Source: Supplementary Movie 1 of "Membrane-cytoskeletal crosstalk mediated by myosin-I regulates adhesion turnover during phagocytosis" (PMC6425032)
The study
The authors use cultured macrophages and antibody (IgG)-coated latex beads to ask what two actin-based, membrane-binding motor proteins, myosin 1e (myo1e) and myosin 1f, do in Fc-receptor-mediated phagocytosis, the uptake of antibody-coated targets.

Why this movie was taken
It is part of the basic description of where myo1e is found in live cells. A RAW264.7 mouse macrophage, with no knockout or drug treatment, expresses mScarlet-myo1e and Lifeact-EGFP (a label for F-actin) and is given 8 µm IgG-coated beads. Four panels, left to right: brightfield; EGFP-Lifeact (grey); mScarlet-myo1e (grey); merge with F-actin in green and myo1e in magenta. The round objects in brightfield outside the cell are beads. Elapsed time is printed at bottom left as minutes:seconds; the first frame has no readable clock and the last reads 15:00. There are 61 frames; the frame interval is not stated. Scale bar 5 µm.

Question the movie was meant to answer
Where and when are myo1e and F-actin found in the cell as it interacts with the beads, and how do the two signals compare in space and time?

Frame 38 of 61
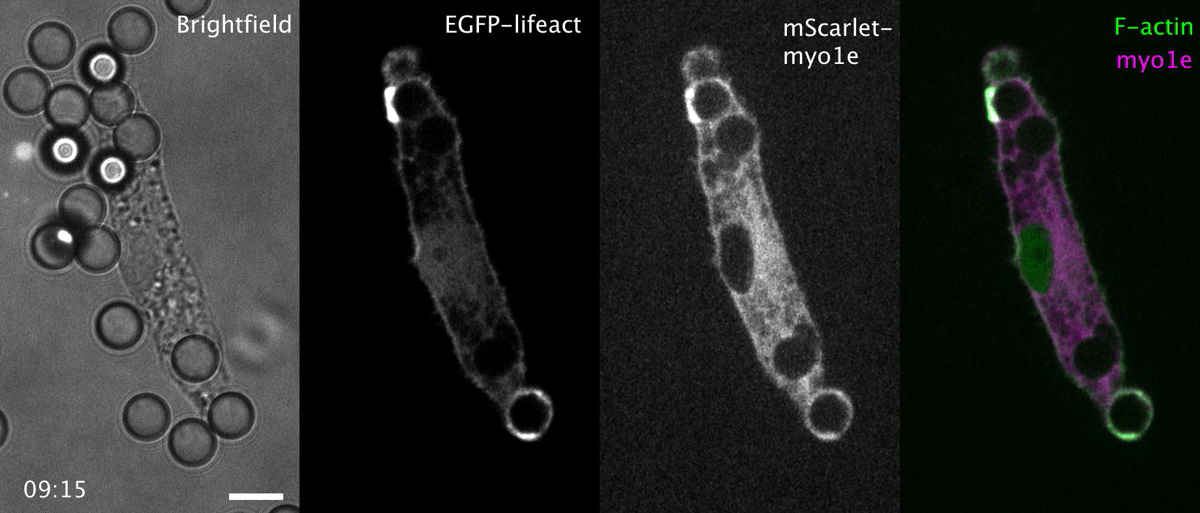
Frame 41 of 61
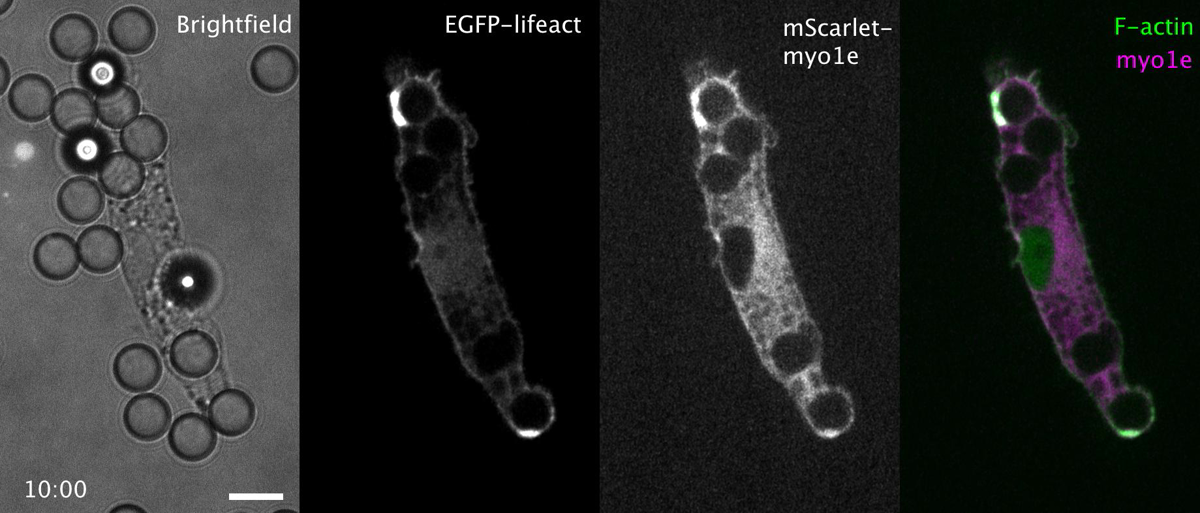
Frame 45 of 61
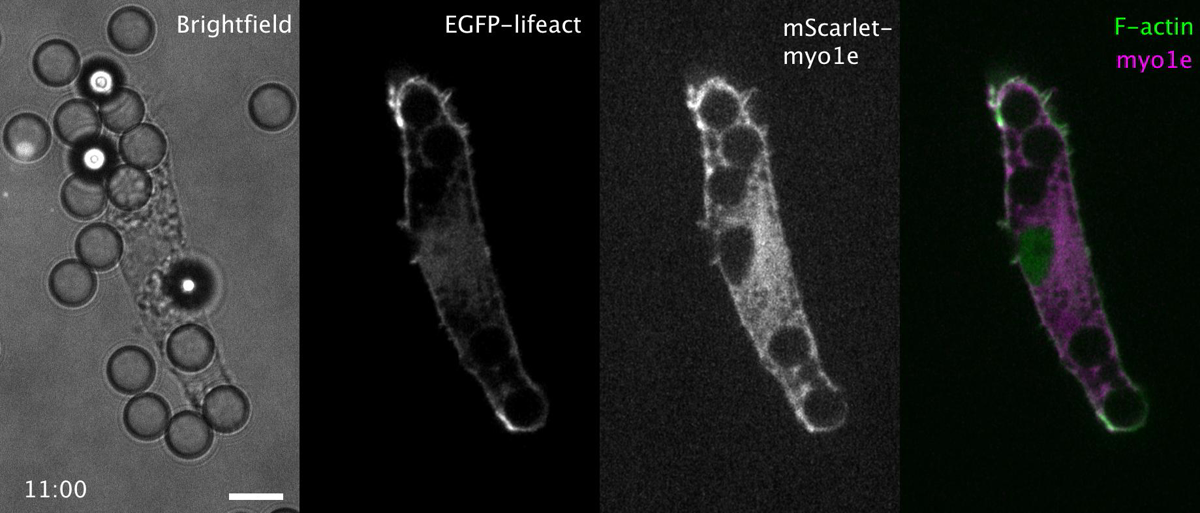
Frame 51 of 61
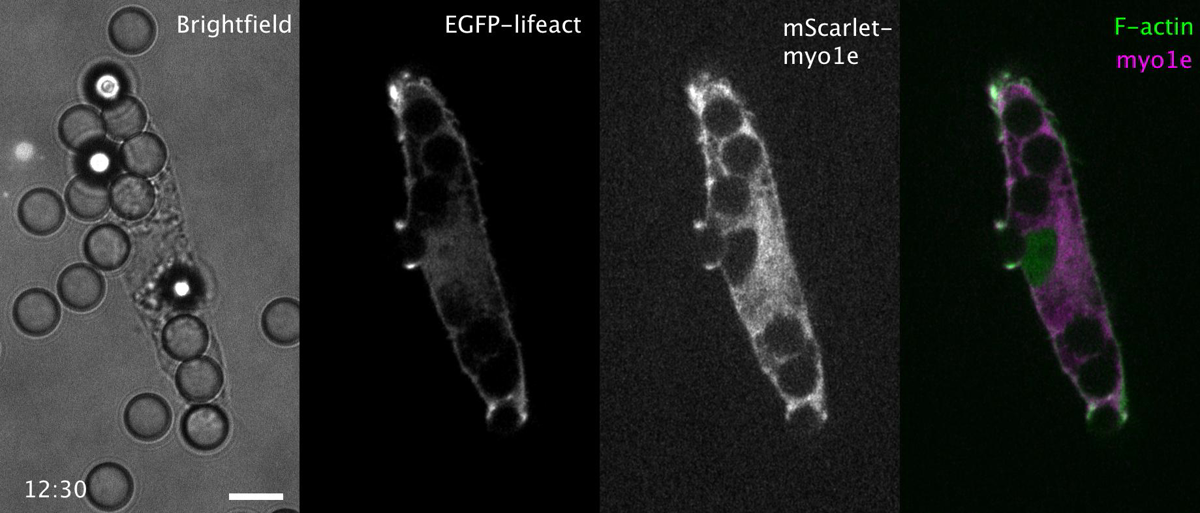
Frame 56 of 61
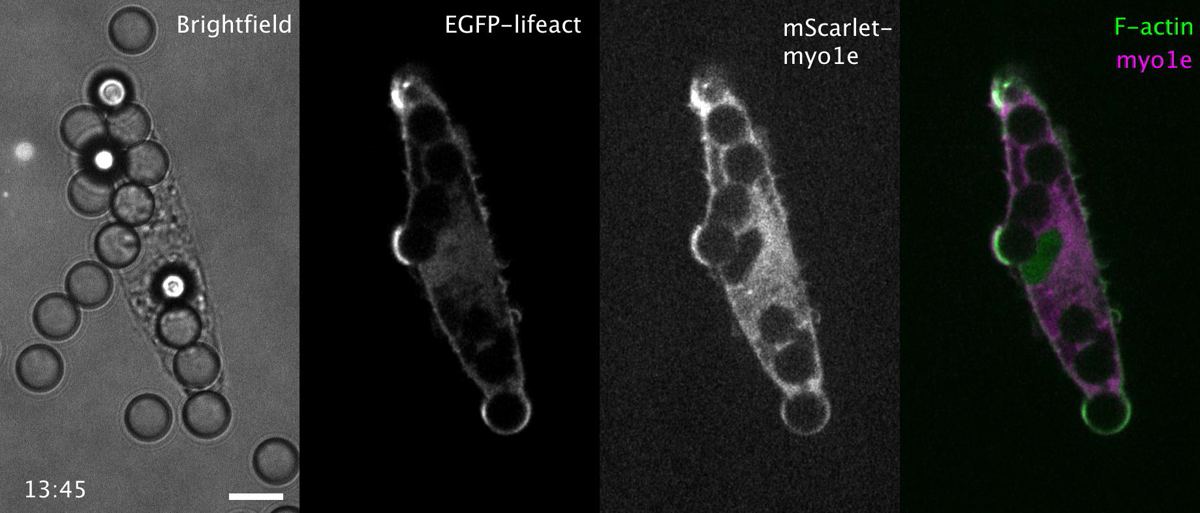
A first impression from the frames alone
A bead entering directly against the nucleus bends it into a crescent. Seen: the myo1e-excluded nucleus is oval at first, is indented from about 12:45, and is a crescent wrapped around the bead by 14:30-15:00, with almost no myo1e-bearing cytoplasm between bead and nucleus. Inference: uptake pushes the bead into the nucleus, and the nucleus acts as the backstop of the cup. Whether this has consequences (lamina strain, chromatin change, a limit on uptake) is unknown from this movie.

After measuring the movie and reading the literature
A swallowed bead flattens and bends the nucleus
In one mouse macrophage, the single bead swallowed right against the nucleus was followed by the nucleus thinning and then curling into a crescent around that bead, as seen in one optical plane.

The test that would settle this, a volume image of bead and nucleus, cannot be run: the movie is one optical plane. The claim rests on one of one bead that touches the nucleus, in one cell. Three other movies opened cannot repeat it.

What is seen is clear. Nucleus and bead are separated by two channels: the nucleus excludes myo1e but contains EGFP, while beads are dark in both. The nucleus is convex through 13:15. A dent facing the bead begins at about 13:30 and becomes a crescent by 15:00, with solidity falling to 0.75 and a concavity of about 10 px. Four of five alternative thresholds without a bead mask agree; the fifth lost half of the nucleus. The reader's 12:45 is thinning, not yet a dent. On a fixed line, from frame 45 to 61, the near edge of the nucleus moves 38 px, the far edge 19 px, and thickness falls from 33 to 15 px. Two other beads, never closer than 9 px, make no dent on their side.

Several measurements count against a simple squeeze. The nucleus had already thinned by a few pixels, and its section area was falling, before close contact. More than half of the summed nuclear EGFP leaves the plane by the end, and the bead's brightfield ring changes, so height or focus shifts. I still favour direct pushing (about 80%), because the dent fits the bead, lies only on its side, and the far edges of nucleus and cell move outward; but out-of-plane displacement very likely contributes, and a pure section effect stays at about 16%.

The first reader's 'backstop' is not shown. The nucleus yields. The bead moves inward faster after its actin cap closes, but so does a tip bead far from the nucleus, at 7-11 px per frame against 4-6 here. The slower flank bead would fit resistance, yet it is one bead each. An outside bead in the same touching chain moves too, so the force source is open. Lamina strain, rupture, chromatin change and limits on uptake are untested.

Fig. 1d seems by eye to show this cup with the nucleus flattening, but ends near closure; no text passage seen mentions it. Supplementary Fig. 1 shows no such crescent. Living nuclei denting around internalised microposts are known, as are crescent host nuclei in entosis and nuclei dented by lipid droplets. What remains new is a single live example during Fc-receptor uptake.

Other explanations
1. Mainly an optical-section effect: the nucleus slides or tilts over or under the bead, giving a notched section: about 16%. For: area and summed EGFP fall by half or more, bead focus drifts. Against: sharp, mutually exclusive borders in one plane and an outward-moving far edge.
2. Nuclear change not caused by this bead (cell stretching, crowding by other beads): about 4%. For: thinning from f31 on, before close contact. Against: the concavity is only on the bead side, with the same outline; 0 of 2 non-touching beads dents it.
3. Segmentation artefact: under 1%. A myo1e-only mask does merge bead and nucleus, the two-channel mask does not.
Source of force unresolved: cup actin, inward drive after closure, or pushing by the touching bead chain. An outside bead in the chain also moves 4-6 px per frame in f59-61.

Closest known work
Nearest: PMC9376816 (passages opened): living nuclei form deep invaginations around rigid microposts internalised by cells, sometimes with rupture. Same: rigid micron-scale object dents a nucleus live. Different: the nucleus moves onto fixed posts, no phagocytosis.
PMC10907354 (passages opened): semilunar host nucleus around an engulfed cell in entosis; a described end state.
PMC10120019 (passages opened): lipid droplets indent hepatocyte nuclei.
PMC5719076 (passages opened): 3 um IgG-bead phagosomes travel to the macrophage nucleus; no denting in the passages read.
PMC9898242, PMC8446022, PMC7279308: keyword queries only, nothing relevant returned.
Left as new: only a live time course of one Fc-receptor bead uptake denting a macrophage nucleus. Ten title/abstract searches did not find one, which is weak evidence of absence.

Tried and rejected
Myo1e-only segmentation merged bead and nucleus. A stationary far edge seen on a rotating axis disappeared on a fixed axis. The apparent thickness jump from 27 to 33 px at f41-43 in a check was a mask effect and vanished with half-level edges. Late speed-up as a nuclear effect: rejected, since a tip bead far from the nucleus speeds up as well. Myo1e leakage as a rupture test: too insensitive. Other movies cannot serve as repeats.

